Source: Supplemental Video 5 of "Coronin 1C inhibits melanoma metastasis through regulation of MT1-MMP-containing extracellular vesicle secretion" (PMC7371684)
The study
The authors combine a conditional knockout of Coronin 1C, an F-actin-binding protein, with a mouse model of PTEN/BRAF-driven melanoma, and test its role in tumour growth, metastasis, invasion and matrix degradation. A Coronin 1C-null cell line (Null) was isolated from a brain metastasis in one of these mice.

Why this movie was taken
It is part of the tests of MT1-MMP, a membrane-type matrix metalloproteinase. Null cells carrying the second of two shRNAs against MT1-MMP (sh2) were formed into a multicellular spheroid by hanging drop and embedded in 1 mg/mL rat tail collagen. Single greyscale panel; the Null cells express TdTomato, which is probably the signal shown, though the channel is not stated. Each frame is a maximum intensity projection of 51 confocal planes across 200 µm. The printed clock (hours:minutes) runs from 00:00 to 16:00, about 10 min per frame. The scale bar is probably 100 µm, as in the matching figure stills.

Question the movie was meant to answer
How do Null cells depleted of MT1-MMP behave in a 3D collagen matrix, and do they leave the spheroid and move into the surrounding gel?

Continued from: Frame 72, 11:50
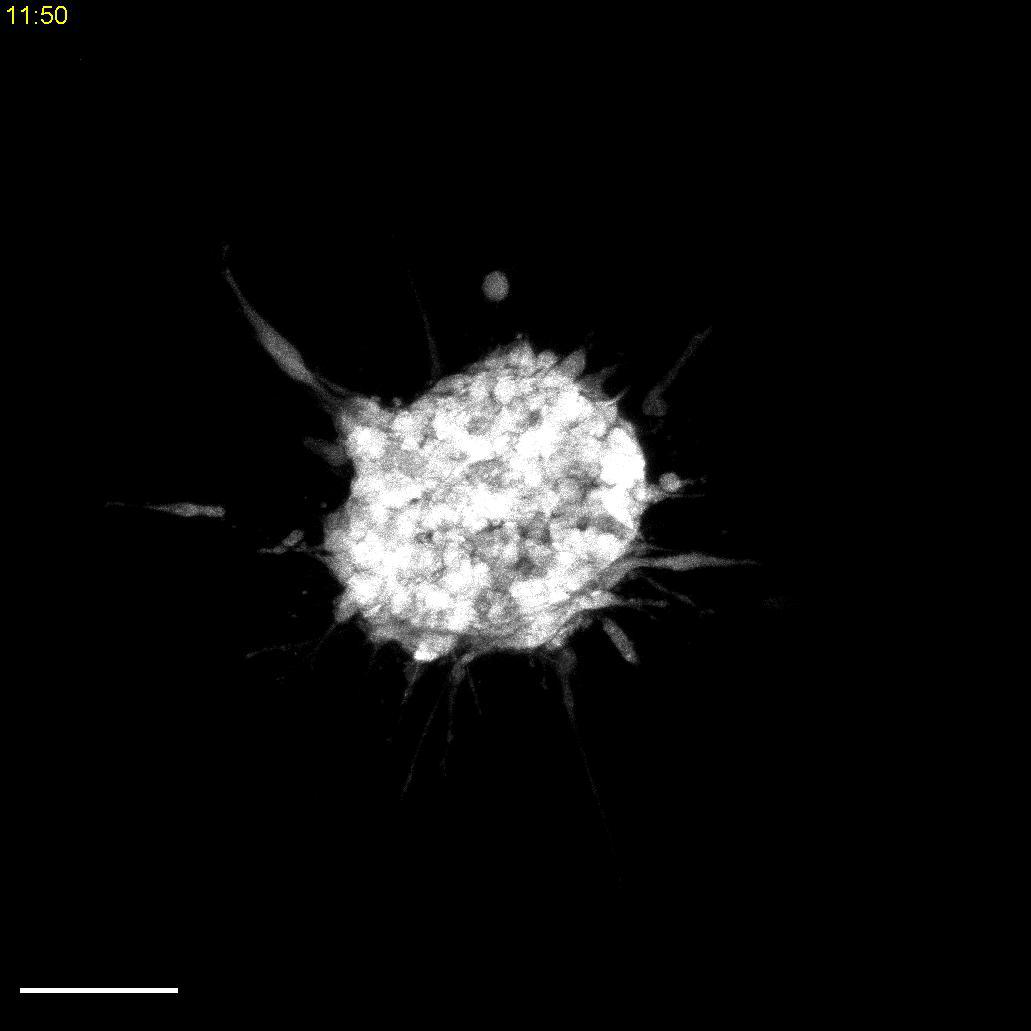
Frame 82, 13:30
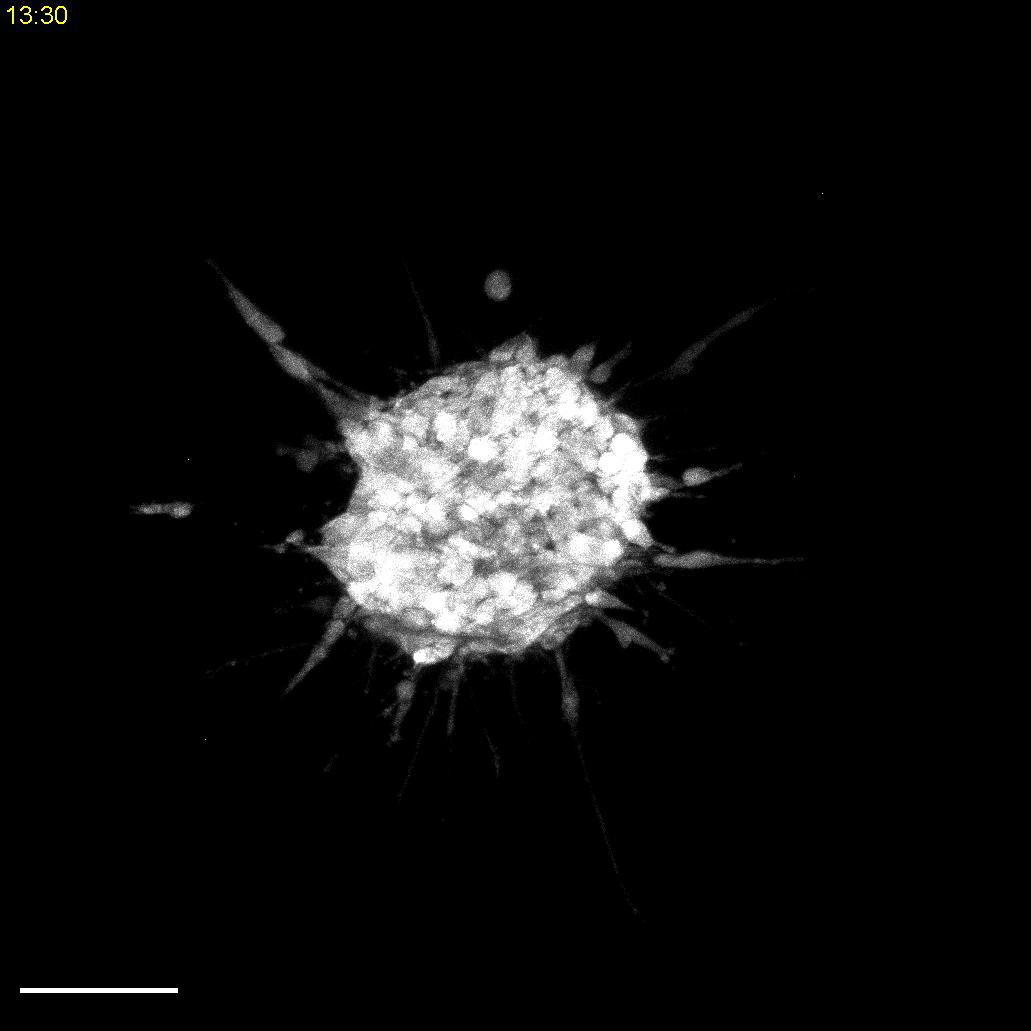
More cells are now feeding their bodies into routes their protrusions had already probed, so invasion is broadening despite the knockdown. On the flank opposite the corner cell, a cell body has moved about 20–25 µm along a thread that still reaches roughly 140 µm ahead. Near the polar cap, a faint cell extended its tip about 45 µm by 12:10, and its body followed later by about 30–35 µm. Next to the former heap flank, a cell held a thin process 95 µm or more long from 12:40 to 13:10; its body then slid outward as the process shortened by about 40 µm, leaving a thick spindle still joined to the mass.

The corner cell has resumed its advance and is no longer alone. From 12:30–12:40 its outline splits into two bodies in line. The second appears within the length of the original spindle rather than arriving from the spheroid, so it is either a cell that had overlapped the leader in projection or the product of a division, although no rounding was seen. A further cell did come from the spheroid: between 12:20 and 13:10 it left the margin along the leader's tail, probably using the same track.

Stop-and-go persists. The heap-flank escaper drew up its rear by about 20 µm while its tip gained only about 10 µm, a paired-process cell extended about 30 µm with little body movement, and the first escaper stays round and stationary. The spheroid's size is nearly unchanged.

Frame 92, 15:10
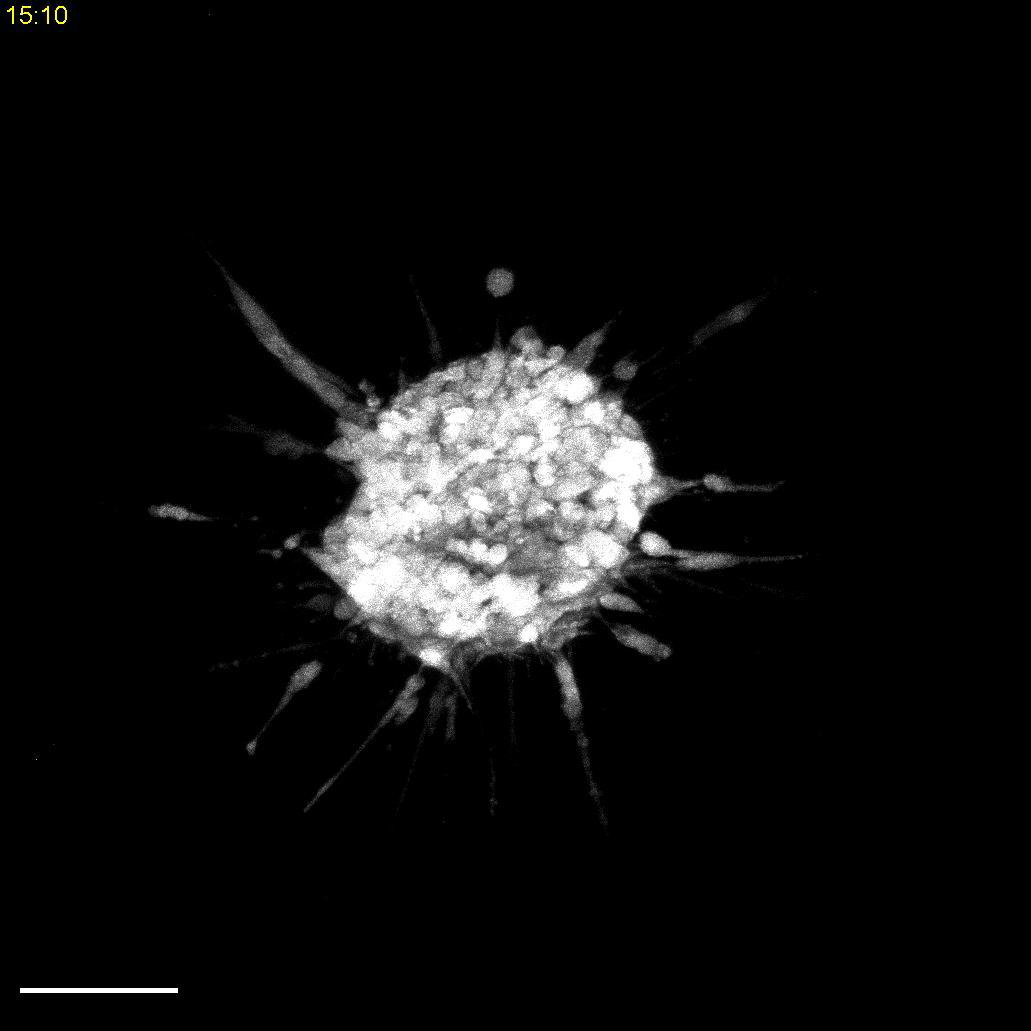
Another cell has detached cleanly, but reach and movement remain loosely coupled. Between the former heap flank and the pole opposite the cap, the thick spindle freed its rear from the mass by about 14:20 and carried its body roughly 30 µm outward, with a thin process ahead. The faint cell near the polar cap also moved its body about 30 µm while its tip barely advanced, so its rear was pulled up along an already occupied route. Actomyosin contraction and rear release probably drive both moves.

Other cells show the opposite balance. One neighbour of the newly freed cell sent its process about 70 µm further, mostly after 14:20, while its body stayed put. The 140 µm thread lost about 50 µm, nearly all of it between 15:00 and 15:10, and became beaded, suggesting lost grip. In the corner cell's track, the two bodies closed the gap between them, but the leader made no clear advance, as if queuing. The heap-flank escaper exchanged its outward process for one facing the spheroid, probably repolarizing, though this could be a tail. The spheroid's size is nearly unchanged.

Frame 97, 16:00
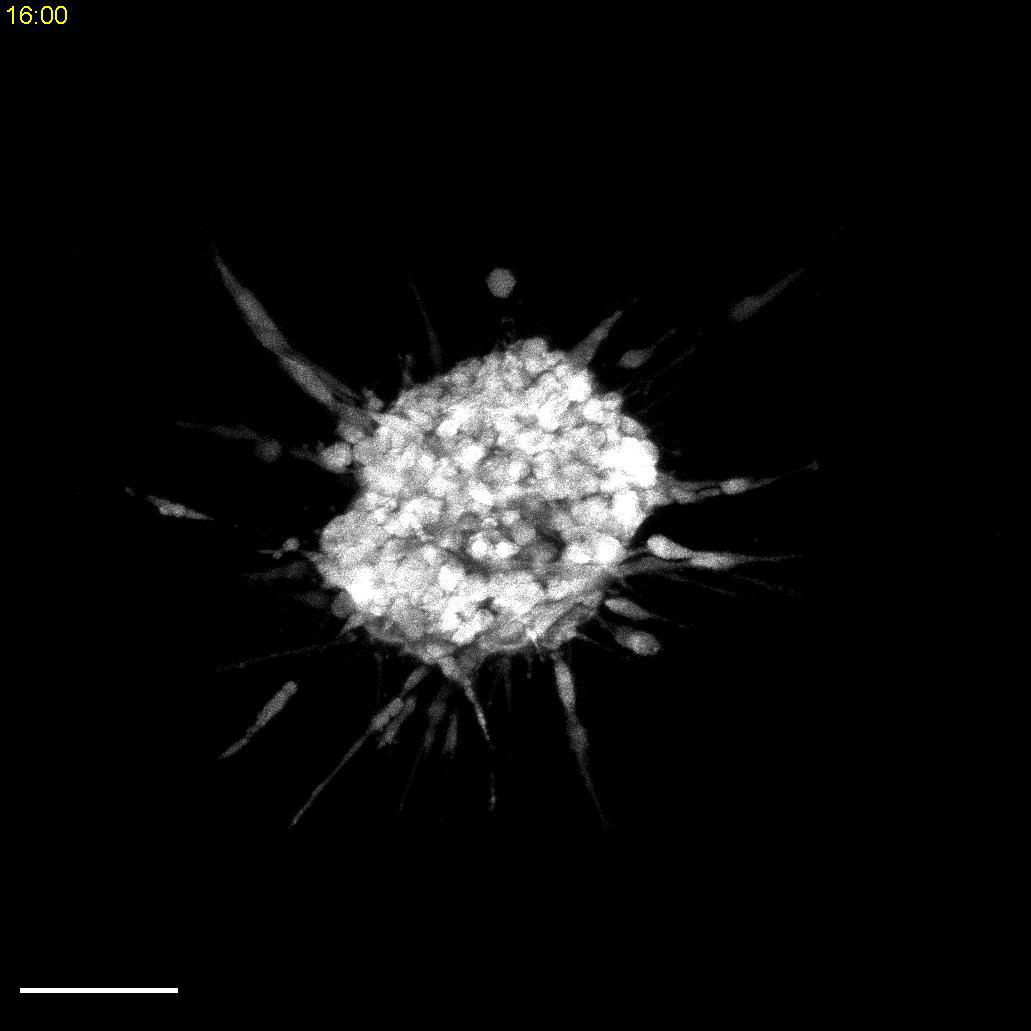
At the end of the movie, the depleted cells are still invading individually, and several are pulling their bodies into routes already held by their processes. The recently detached spindle moved its body about 25–30 µm and its tip rather less, so its process shortened. Its neighbour, stationary during its long extension, has now begun to follow with a body shift of about 20 µm. The faint polar-cap cell drew up its rear by about 25 µm while its tip also gained ground. Actomyosin contraction behind a gripped front would explain all three.

Polarity is renewed too: from 15:30 the heap-flank escaper regrew a thin, broken outward process of about 30 µm without moving, while keeping the tail that faces the spheroid. It is not permanently arrested, but it has not settled on one direction. A small round cell near the cap became pointed and sent out a process. The corner leader and round first escaper remain stalled.

MT1-MMP-depleted Null cells can therefore leave the spheroid, though most stay within it. Residual MT1-MMP, other proteases or existing pores could permit this; this movie alone cannot show how much invasion was lost.

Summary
The melanoma spheroid first pulled itself together, then released single cells into the collagen. Between 00:00 and 03:50 its loose, round cells merged into a smoother, tighter mass, probably through adhesion and actomyosin tension, while thin processes probed the gel and often withdrew. The first cell body separated by 03:50, then stalled. From about 05:50 processes routinely ran ahead of bodies. The heap-flank cell pulled clear by 07:50 and the corner cell drew its body out by 09:50, so bodies can pass despite the knockdown. From then on invasion spread around the margin but stayed stop-and-go, with forked fronts, restarts and processes that collapsed by 50–60 µm within ten minutes. One cell beside the paired processes freed its rear by 11:10 and travelled about 75 µm between 09:50 and 11:50 before fading from view; another detached by about 14:20, and by 16:00 several spindle cells were drawing their bodies along routes their processes had held. The likely cycle is protrusion, grip, contraction and rear release, with body passage often slowest. Most cells stayed in a mass about 200 µm wide.

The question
Null cells given MT1-MMP shRNA sh2 do leave the spheroid and enter the surrounding collagen, mostly as single, elongated cells. The movie answers this part clearly: one separated body at 03:50, a second at 07:50, and at 16:00 several separate cells, the farthest bodies roughly 80–110 µm from the mass, plus many attached processes. This movie alone cannot say how MT1-MMP loss changes the behaviour, but the study's companion movies suggest a strong reduction. A Null spheroid without the knockdown (Supplemental Video 1) had many cells in the gel by 05:27 and by 15:41 was surrounded by a dense halo covering about twice the area of its core; here escaped cells and processes cover about a quarter of the core area at 16:00. The sh1 spheroid (Supplemental Video 4) is similarly sparse. The comparison is rough: the Null spheroid is larger, acquisition differs, each condition is one spheroid, and none of these movies shows a non-targeting shRNA, the knockdown level or the collagen. Protease-independent passage and residual protease therefore remain indistinguishable, and projection hides movement in depth.

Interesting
1. Processes often preceded their cell bodies by hours. Passing the nucleus through collagen pores may limit speed; in other cancer cells MT1-MMP is needed mainly where pores are tighter than the nucleus (PMC6160491). The lag is well supported, the cause only moderately. Label nuclei, image collagen by reflectance, vary pore size, and compare control, knockdown and rescued cells.

2. From about 12:30 the corner cell's outline held two bodies in line, and a further cell moved off the margin along the same tail. The second body appeared within the original spindle, so it may be an overlapping cell revealed as the two slid apart, or a division. The line of cells is clear; that a leader opened or aligned a shared track is a guess. Test with 3D tracking, nuclear labels, and staining for cleaved collagen with and without a broad MMP inhibitor.

3. The first escaper alternated between processes and a round shape, ending round and nearly stationary, while others stayed spindle-shaped. This could be reversible loss of grip, preparation for division or cell stress. The shape changes are certain, the cause unknown. Test with integrin-adhesion, cell-cycle and viability reporters, and with ROCK inhibition.

